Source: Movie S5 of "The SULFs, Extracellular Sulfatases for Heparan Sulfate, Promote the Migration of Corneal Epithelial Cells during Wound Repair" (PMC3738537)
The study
SULF1 and SULF2 are extracellular enzymes that remove 6-O-sulfate groups from heparan sulfate chains, which bind many growth factors and other signalling proteins. The authors study these enzymes in wounded mouse corneas and in scratch-wounded monolayers of cultured mouse and human corneal epithelial cells.

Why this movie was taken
It is the SULF2-knockdown half of a pair; Movie S4 shows cells given a control shRNA. The cells are THCE, an SV40-immortalized human corneal epithelial line, transduced by lentivirus with an shRNA against human SULF2 (shRNA1). A confluent monolayer on uncoated plastic was scratched with a 10 µl pipette tip. Single panel, transmitted light (bright-field in the methods, phase-contrast in the figure legend), 10× objective, 37°C, 5% CO2; no fluorescent marker. The methods give one image every 15 min, but whether each movie frame is one such image is unsure. No clock or scale bar is visible in the frames supplied.

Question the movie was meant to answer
How do the cells at the two edges of the scratch behave over time when SULF2 is knocked down, and what happens to the gap?

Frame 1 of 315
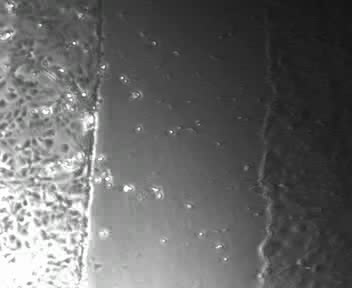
A confluent sheet of human corneal epithelial cells has just lost a strip of itself, and its two new margins face each other across bare plastic. In the cornea, such a sheet repairs itself when cells near the edge loosen and flatten, extend lamellipodia and crawl inward while still joined to followers; division behind them helps restore cell number. Heparan sulfate on these cells and in their matrix tunes this response by binding growth factors and other ligands. SULF2 trims its 6-O-sulfates, which in other systems can release Wnt ligands for signalling but weaken FGF2 receptor complexes. Knockdown should leave chains more 6-O-sulfated, and the movie asks how that changes advance into the gap; nothing here shows the knockdown itself.

For now the wound looks fresh. Cells on the better-lit side remain packed and polygonal up to a nearly straight margin, whose bright rim probably marks cells retracted or rolled up by the tip. The opposite margin is more jagged, and uneven lighting hides most cells behind it. Neither side shows obvious broad lamellipodia. The scattered refractile bodies in the gap are probably dislodged or dying cells and fragments, not migrants.

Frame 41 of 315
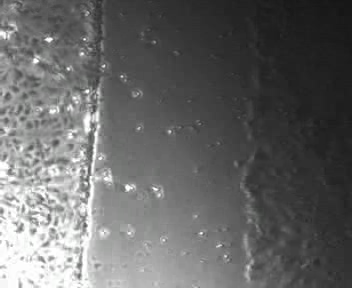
The two sides of the wound have begun to behave differently. The sheet on the dim side is advancing as one connected front, with no cells breaking away. Its jagged margin moves steadily into the gap and narrows it by roughly a tenth, while most of the refractile bodies on the plastic stay put, so this is not stage drift. One body just ahead of the rim is an exception: it travels the same way by about a sixteenth of the gap. It may be riding on a lamella too thin to see, or be a lone crawling cell. The rim also becomes fainter and more broken, probably because edge cells are flattening and spreading.

The opposite margin has not advanced. Cells behind it change shape and position, and the strip just inside it becomes broader and more granular, so these cells are active but held up. Since its bright line barely changes shape, I would revise my first reading: it may be a groove or ridge scored into the plastic rather than rolled-up cells, and cells may be crowding against it. That would be a local obstacle, so this asymmetry cannot be credited to SULF2 loss, which should affect both sides.

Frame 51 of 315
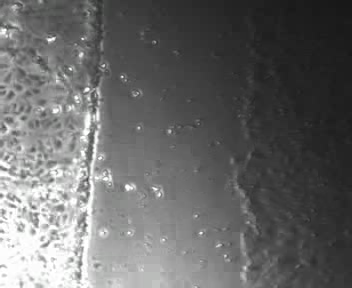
The front on the dim side keeps moving as a connected sheet, but no longer evenly. Its middle stretch pushes out into a blunt lobe while the margin on either side gains less ground, and most debris on the plastic holds its position. The cells in the lobe probably have stronger traction and pull on neighbours through intact junctions, as leader cells do in other epithelia. Local differences in adhesion to uncoated plastic could produce the same bulge. No migrant detaches, so SULF2-depleted cells can still crawl and stay cohesive; whether they do so more slowly than normal needs the control movie.

Across the gap, the bright line still does not move, which supports a fixed ridge or groove. The cells behind it remain active, shifting and changing shape. One bright, rounded pair near the edge disappears partway through the interval; it may be daughters flattening after division, or loose cells washing off.

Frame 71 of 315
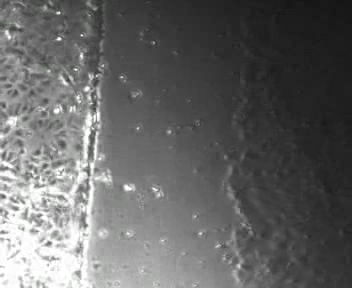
The connected front on the dim side is still crawling, and its advance has evened out. The margin on both sides of the lobe now gains nearly as much ground as the lobe itself, together closing roughly another twentieth of the gap. The lobe persists without pulling far ahead, so I would soften the leader-cell idea: neighbours keep pace, as expected if many edge cells generate traction and intact junctions share the load. Division behind the front may add cells, but I cannot identify any there.

Across the gap, the line remains fixed, but the cells behind it are not idle. Many near the brighter end become longer and less tightly packed, a shape consistent with motility or strained contacts. Just beyond the line, a fan-shaped refractile clump keeps the outline it had at the start, so nothing shows it spreading. It may be a few attached cells left outside the margin or debris stuck to it; no cell is seen crossing the line.

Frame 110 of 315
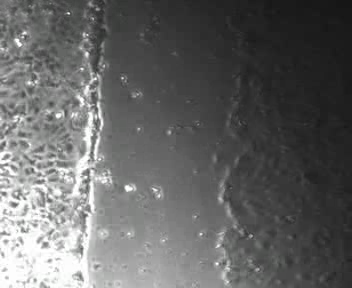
The front on the dim side keeps closing the gap as one sheet, by about another twentieth. That took nearly twice as many frames as the previous twentieth, so it has slowed to about half its earlier pace. The flank nearer the bright end has drawn level with the lobe. Just beside the lobe, the refractile body that has travelled ahead of the rim since the start moves on by about a fifteenth of the gap, slightly faster than the sheet behind it. It is probably carried near the tip of a thin lamella, which keeps a modest leader-cell role possible, or is itself a small migrating cell. No cell clearly detaches.

Across the gap, the fixed-groove reading needs correcting: midway along the supposedly fixed line, its outer edge has bowed slightly into the gap and stayed bowed, while its inner border has broadened and shifted back. A scratch in plastic would not do this, so at least part of the line is probably piled or rolled-up cells, perhaps along a ridge. Nearby cells stretch toward it in rows, suggesting tension on their junctions. Little ground is gained, and the fan beyond the line keeps its outline, leaving its nature unresolved.

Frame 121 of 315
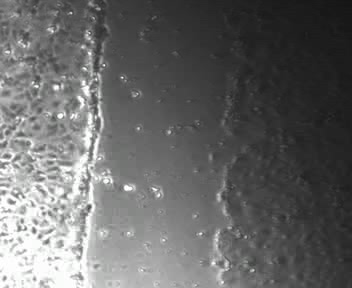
The front on the dim side is still crawling forward as a joined sheet, gaining roughly a fortieth of the gap while debris on the plastic holds position. The flank nearer the bright end now leads slightly, and the notch between it and the lobe has become shallower, so lagging cells are catching up. Shared traction through intact junctions probably explains this better than one dominant leader, though local adhesion could contribute. The refractile body beside the lobe moves on ahead of the rim.

The gain is spread over the interval, not saved for its end, and its pace matches the slower advance of the previous interval. The slowing I noted earlier is therefore real.

Across the gap, the piled margin keeps its outline and cells behind it rearrange without advancing. More rounded, refractile cells dot the sheet there, either in mitosis or dying and loosening. The clump beyond it looks like a cluster of compact round bodies, which fits loosely attached cells or debris better than spread ones.

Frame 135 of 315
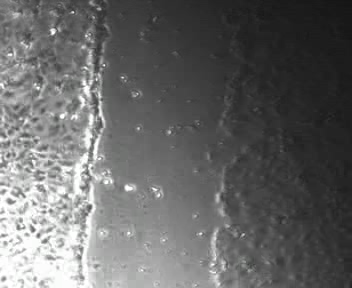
The front on the dim side is still crawling as a joined sheet, but now mainly on the flank nearer the bright end, which gains about a fiftieth of the gap while the lobe gains about half that. Debris on the plastic stays put. That flank's ragged rim has smoothed into a continuous arc as its lagging stretch catches up. Tension shared through junctions, perhaps helped by an actin cable along the free edge, could do this; spreading of individual edge cells could too. The advance is small but steady across the interval.

Across the gap, the already bowed part of the margin pushes out slightly into a blunt point. This supports living cells in the ridge, though they have not opened a broad front. Behind it, cells exchange positions and a bright, rounded cell disappears, leaving only faint texture. It may have flattened after mitosis or detached; no daughter pair is visible. The refractile bodies beyond the margin hold their places, more like debris than migrants.

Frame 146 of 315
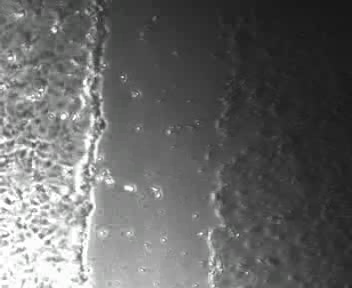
The front on the dim side has moved forward along its length by about a fortieth of the gap, with the lobe and both flanks gaining similar ground and the debris on the plastic staying put. Refractile bodies lying on the sheet well behind the rim shift toward the gap by at least as much as the rim itself. Follower cells are therefore probably travelling with the edge, which argues against edge spreading alone as the explanation I left open earlier. Coupled followers could be pulled through junctions or crawl with hidden lamellipodia of their own; pushing by cell division cannot be excluded. The gain accrues through the interval at about the slower pace the front has held lately.

Across the gap, the piled margin gains almost nothing. At its blunt point, a dark wedge becomes a more rounded body, probably a cell losing spread contact. Behind it, another round, refractile cell appears beside two existing ones, entering mitosis or loosening and dying; no division is visible.

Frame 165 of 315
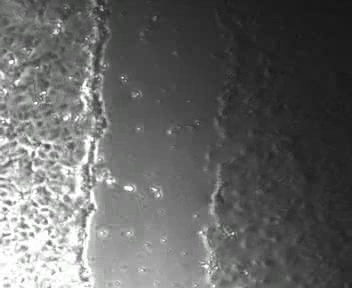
The advancing front is reaching farther onto the plastic than its visible rim suggests. A refractile body that had not moved since early in the movie now travels backward, toward the lobe, by about a sixteenth of the gap, before the visible rim has reached it. Edge cells have probably touched it with thin lamellipodia and drawn it rearward; in fibroblasts, beads stuck to a lamellipodium ride its retrograde actin flow (PMC5299216). The body beside the lobe that had run ahead of the rim has meanwhile stopped.

The rim itself gains unevenly. Next to the lobe, the flank nearer the bright end pushes out a corner by about a twentieth of the gap, until it meets another refractile body that has stayed put. The lobe gains little, and its beaded rim becomes a smooth line, as if edge cells spread and share tension. No cell detaches.

Across the gap, the piled margin advances only slightly. Behind it, cells become more sharply outlined and rearrange, and the inner bright band narrows beside the bowed stretch, probably as piled cells flatten or are drawn back into the sheet. These cells remain motile without turning that activity into much closure.

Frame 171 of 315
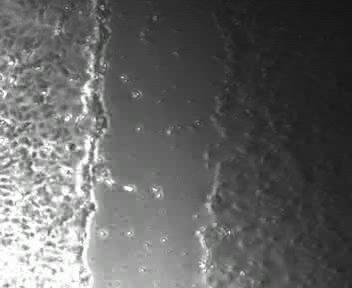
The advancing sheet is evening out its front again: cells along the flank nearest the bright end, which had hung back while the corner beside the lobe pushed ahead, now gain roughly a fortieth of the gap. The corner gains about half as much, and the lobe moves mainly along the side facing it. Most debris on the plastic stays put, while the refractile cluster behind the corner shifts toward the gap with the rim. This supports follower cells moving with the edge, and the alternating lead suggests that junctions let neighbours catch up, though local adhesion could also set the order. The body drawn back toward the lobe creeps closer to the rim, so the cells there probably still hold it.

Across the gap, the piled margin nearly keeps its outline. Behind it, cells change shape, one member of a refractile pair fades, and a dark, compact body with a bright rim becomes distinct. That cell may be rounding for mitosis or dying; no division is visible. A diagonal row of dark cells also lines up toward a compact dark knob in the margin, near the bright end, perhaps under tension. Their activity still adds little closure on that side.

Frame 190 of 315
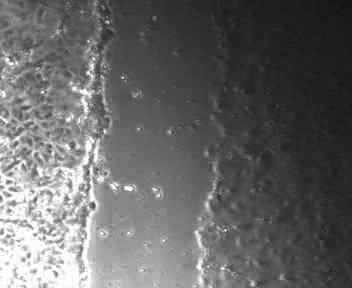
The connected front on the dim side is still crawling, by only about a hundredth of the gap along the lobe and up to a fiftieth on the flanks. Its edge cells keep handling loose material: the body drawn back toward the lobe merges with the rim, and a second one, near the leading corner and motionless until now, starts moving toward the sheet. Thin lamellipodia ahead of the visible rim probably pull both in. The lobe's once smooth rim has become beaded again, so any actin cable there is at best transient.

Across the gap, the piled margin is yielding in places: the bowed stretch pushes out by roughly a fiftieth of the gap, and a small dark bulge forms farther toward the dim end. The compact dark knob near the bright end becomes more distinct without advancing. The bright inner band thins and breaks up beside sharply outlined, elongated cells, probably as piled cells flatten or rejoin the sheet. The dark compact body persists without dividing, which makes mitosis less likely than a dying or overlying cell.

Just beyond this margin, one refractile body gradually separates from its clump while neighbouring debris stays fixed. It may be a living cell crawling away or a loose fragment being nudged.

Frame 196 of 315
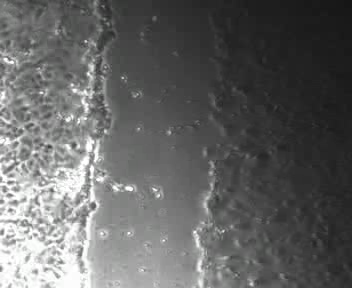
The piled margin seems to be engaging the cells behind it at the compact dark knob near the bright end. The diagonal strand of darker, elongated cells that pointed at the knob earlier becomes distinct again, running to it from within the sheet, so it marks a recurring alignment rather than flicker. These cells are probably aligned by tension through their junctions, either pulled by a cell crawling at the knob or crawling toward it themselves; thinning of the pile could also have exposed an existing row. The knob itself gains almost nothing, and the dark compact body farther back still does not divide.

Just beyond this margin, one refractile body stretches toward its separated neighbour at the last step. This slightly favours living, attached cells over loose fragments, but one step is weak evidence.

Across the gap, the connected front creeps forward by roughly a hundredth of the gap, with no cells detaching. The body near its leading corner is still being drawn toward the sheet. Both margins remain active, but one still does most of the closing.

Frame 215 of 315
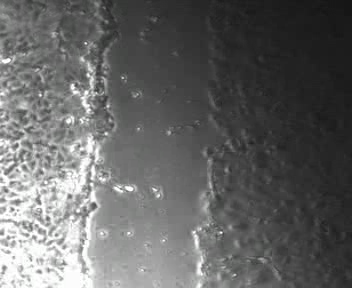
The cells in the piled margin are gaining a little ground where they were already yielding. The bowed stretch swells outward by roughly a fiftieth of the gap, and the dark knob near the bright end sharpens to a point without advancing far. The strand of cells behind the knob persists but becomes less continuous, so any tension along it is probably being redistributed as neighbours rearrange. The dark compact body fades gradually into granular, refractile material with no clear daughters, which favours death or burial under other cells over mitosis.

Beyond this margin, the refractile body that stretched toward its neighbour stays elongated, strengthening the case for an attached, living cell.

Across the gap, the sheet gains about a fortieth of the gap on the flank toward the dim end, but little at the leading corner, where the body being drawn in reaches the rim. The lobe's rim is smooth again, so edge cells may alternate between individual spreading and shared tension. Deep behind the corner, a long, thin, curved strand appears and persists: perhaps stretched cells or a fold in the sheet under traction, though a fibre settling on top is possible.

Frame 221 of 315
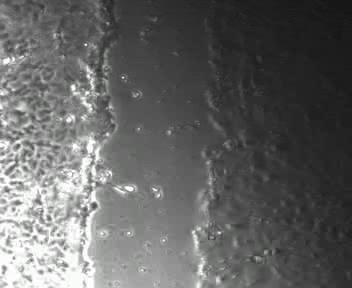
The connected sheet on the dim side is close to a standstill over this short interval: the flank nearer the dim end gains about a hundredth of the gap, and the lobe and leading corner less. Behind that flank, a few thin lines appear roughly parallel to the margin and persist, perhaps cell rows or shallow folds under tension as followers rearrange. The long curved strand behind the corner breaks up early into compact refractile bodies and a short remnant that stays, so loose material or briefly stretched cells now fit better than one stable fold.

Across the gap, the bowed stretch gains only about a hundredth, though a dark body becomes distinct at its tip, probably an edge cell thickening or rounding. Cells farther back rearrange into larger-looking outlines, without visible division. Just beyond the margin, the elongated refractile bodies merge into one tapered shape with a thin tail toward the sheet. This favours attached cells, but it makes little headway.

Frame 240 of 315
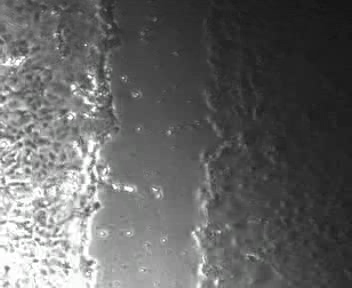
The piled margin is now yielding at several points at once, while the opposite front has little to show. The bulge toward the dim end moves out by about a twenty-fifth of the gap, partway through the interval, the tip of the bowed stretch and the dark knob near the bright end gain about half as much, and still nearer the bright end a new dark bulge forms. Behind them, cells stretch into rows pointing at the edge, again suggesting tension through junctions or crawling toward these outlets. Cells therefore probably escape the pile locally rather than as one broad front.

Just beyond, the clump touching the margin shrinks, and the tapered body loses its tail and separates into two compact pieces. I read attachment too firmly there; retracting cells, dying cells or loose fragments all still fit.

Across the gap, the lobe and adjacent dim-end flank gain about a sixtieth and the leading corner almost nothing. The rim joining lobe and flank becomes a continuous line, probably as lagging edge cells spread, and the thin lines behind the flank persist, favouring strained cell rows or folds.

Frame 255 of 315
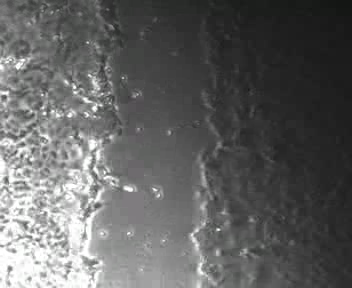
The piled margin is still giving way locally, notably at the newer dark bulge near the bright end. Cells there spread into a broader lip, moving out by roughly a thirtieth of the gap; the older dark knob and the tip of the bowed stretch gain less. The diagonal strand behind the knob breaks up, so that alignment was not needed to hold its position. Behind the bowed stretch, refractile bodies multiply into a row pointing toward the edge. They may be cells rounding along a line of tension, or dying cells squeezed out of the sheet.

Just beyond the margin, the clump stretches into a chain reaching the fixed bright body. This again favours attached cells, though the outer bodies do not advance.

Across the gap, the lobe gains about a fiftieth and the leading corner less. The cleft between lobe and dim-end flank narrows, probably as edge cells on its two sides spread together, and no cell detaches.

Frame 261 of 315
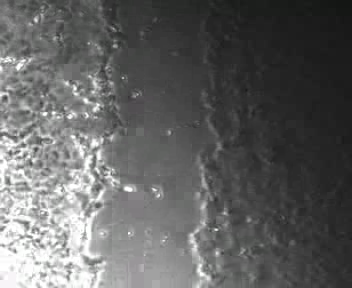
Both margins are nearly stalled over this short interval, while cells inside the piled side keep rearranging. Behind the pile, cells change outline early and keep their new shapes, and the broad bright patch beside the margin breaks into finer texture. This is probably more piled cells flattening or rejoining the sheet. The lip near the bright end extends slightly, but the older bulge and bowed tip gain almost nothing, so motility here is still mostly reshuffling rather than closure. The row of refractile bodies behind the bowed stretch persists without visible daughters, making mitosis less likely than dying or loosely attached cells.

Beyond the margin, the chain shortens and its link to the fixed bright body weakens, so I read attachment too firmly again.

Across the gap, the lobe, cleft and flanks hold position and no cell detaches. The thin lines behind that front fade only as the video refreshes, so I infer no relaxation of tension.

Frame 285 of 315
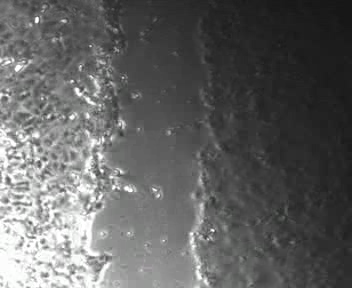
The piled margin is now the more productive side, because its cells keep escaping at two outlets. The lip near the bright end moves out by roughly a twenty-fifth of the gap, and the edge beside the clump gains about as much as cells fill in around it. Neighbours are probably being drawn along through junctions or released from the same pile. The pile's bright band breaks into granular fragments beside more sharply outlined cells, again consistent with flattening or rejoining the sheet. At the bowed tip, a refractile body appears partway through and persists, probably an edge cell rounding or a dying cell carried to the rim.

The row of refractile bodies behind that tip largely disperses, so it did not mark a lasting line of tension. Just beyond the margin, the clump spreads into two short arms without migrating away.

Across the gap, the lobe and dim-end flank gain about a fiftieth while the leading corner gains only about a hundredth. The refractile cluster behind the corner shifts slightly gapward, suggesting followers still move or compact behind the nearly stalled corner.

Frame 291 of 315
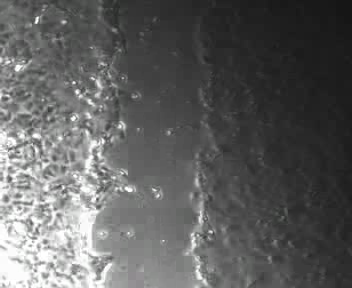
The cells of the piled margin are stretching toward the clump just beyond it. In the notch beside the clump, a compact dark body gives way to a fan of elongated cells pointing at it, so the notch fills partway into a slanted edge that gains about a twentieth of the gap. This strengthens the case that the clump includes attached cells continuous with the sheet, perhaps providing traction; cells crowding into a concave corner could do the same. Farther back, cells take on larger, clearer outlines, probably flattening as the pile relaxes. The lip nearest the bright end nearly holds, so its recent lead has not continued.

Across the gap, the dim-end flank and the lobe gain only a hundredth or two, and the flank's far stretch becomes a thin, smooth rim, as expected if edge cells spread. A small point pushes out beside the leading corner while the refractile cluster behind it breaks up, so that cluster is no longer a reliable marker of follower movement. The slow front therefore adds little here, while the piled side does most of the closing.

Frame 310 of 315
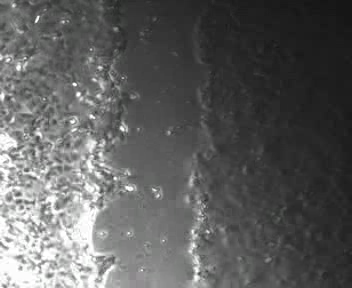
The connected sheet on the dim side is levelling its front. The lobe gains about a thirtieth of the gap, the cleft beside it fills somewhat faster, and the dim-end flank gains about half as much as the lobe. The small point beside the leading corner draws back or is absorbed as its neighbours advance, so it was a passing protrusion rather than a leader cell. The lobe's rim is beaded again. Shared tension through junctions, together with spreading of lagging edge cells, would produce this straightening.

Across the gap, cells behind the clump form more distinct diagonal strands pointing at it, and the edge on both sides of them fills in by about a twentieth, yet the clump's brightest body hardly moves. They may be pulling against a firm attachment, or simply crowding. The lip nearest the bright end extends slightly. Farther back, cells keep rearranging, with no clear division.

Near the end of the movie the gap is narrower but well open. SULF2-depleted cells still migrate cohesively; whether closure is impaired needs the control, especially with this piled margin.

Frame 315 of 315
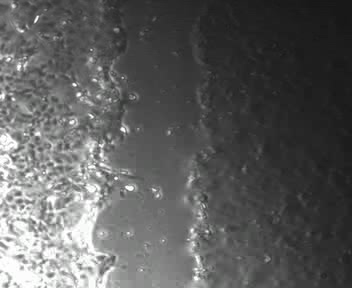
A cell at the piled margin has probably sent a long, thin process into the gap, so the strands that pointed at the clump now look like attempted migration rather than crowding. One strand now ends in a tapered, spindle-like extension running past the clump's inner body, still joined to the sheet. The clump itself does not follow: its brightest body is rounder, and bare plastic shows where cells had bridged to it. This weakens my idea that the clump anchored those cells; dying or loosely attached cells now fit better. Behind the margin, cell outlines sharpen without division. These changes appear together midway, probably as the video refreshes, so they give no speed.

Across the gap, the lobe and dim-end flank gain a sliver at most, still as one sheet.

The movie ends with the gap narrower but open. SULF2-depleted cells can spread, crawl and stay joined; whether they close more slowly than control cells cannot be read from this movie alone.

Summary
Corneal epithelial cells close a wound by flattening at the free edge, gripping the substrate and crawling inward while junctions carry followers along. Heparan sulfate tunes the growth-factor signals behind this, and SULF2 edits its 6-O-sulfates. A new picture appears every five frames, 63 in all; at 15 min each the movie would span about 15.5 h, though that interval is not confirmed.

At frame 1 the two margins face each other across bare plastic. The dim-side sheet crawls in as one front and alone covers roughly a quarter of the original gap by frame 121, a third by 190 and two fifths by 315. Its pace halves soon after frame 71 and later falls to about a third. Its lead passes between neighbouring stretches without clear detachment.

Cells of the opposite, piled margin cover only about an eighth of the gap on average. Its bowed stretch creeps out from about frame 80, a dim-end bulge from about 165, a bright-end lip from about 200, and the edge beside the clump fastest of all after 240. By 315 the gap is slightly under half its starting width and open.

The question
After SULF2 knockdown, one margin migrates as a cohesive, slowing sheet, while the other is nearly stationary and then yields locally. The gap narrows by just over half but does not close.

The control movie has the same frame count and the same refresh every five frames. Its gap starts clearly wider, yet both margins advance and meet at about frames 255 to 270. Taking the two magnifications as equal, as the shared 10× objective implies, the knockdown's free front at first matches the slower control margin, but from frame 71 to 211 it covers less than half the distance of either. The pair therefore fits impaired, unsustained migration after SULF2 loss. It is one wound each, with unequal starting widths, no knockdown check on screen and a piled margin only in the knockdown. That margin is an obstacle from the first frame, so the free front is the fairer comparison.

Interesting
1. Cells leave the piled margin at separate outlets that open at different times (frames 80 to 315). A rolled edge or ridge may block traction until cells flatten locally. I am confident of the staggered timing, less of the cause. Test: confocal height imaging with an actin label, comparing tip-scratched wounds with wounds left by lifting a removable barrier.

2. Two refractile bodies that had lain still are drawn back into the advancing front (about frames 141 to 181 and 176 to 211), starting before the visible rim reaches them, while a third travels ahead of the rim from frame 1. The simplest reading is thin lamellipodia reaching past the rim and pulling material rearward; in fibroblasts, beads bound to a lamellipodium ride retrograde actin flow (PMC5299216). I am confident of the motion, moderately of the cause. Test: coated beads on the plastic with an actin label, in both genotypes.

3. The free front slows, while control fronts keep moving. Weaker growth-factor signalling, poorer adhesion or exhausted medium could do this. Its rim looks more beaded by frame 315 than at 255, but its contrast stays within its earlier range. Test: refresh medium, add growth factor or coat the plastic, in both genotypes, and rescue with shRNA-resistant SULF2.

4. A thin, spindle-like process enters the gap at frame 315. It may be a cell starting to migrate individually, or one stretched by a retracting neighbour. Confidence is low, since the movie ends there. Test: longer imaging with membrane and E-cadherin labels.

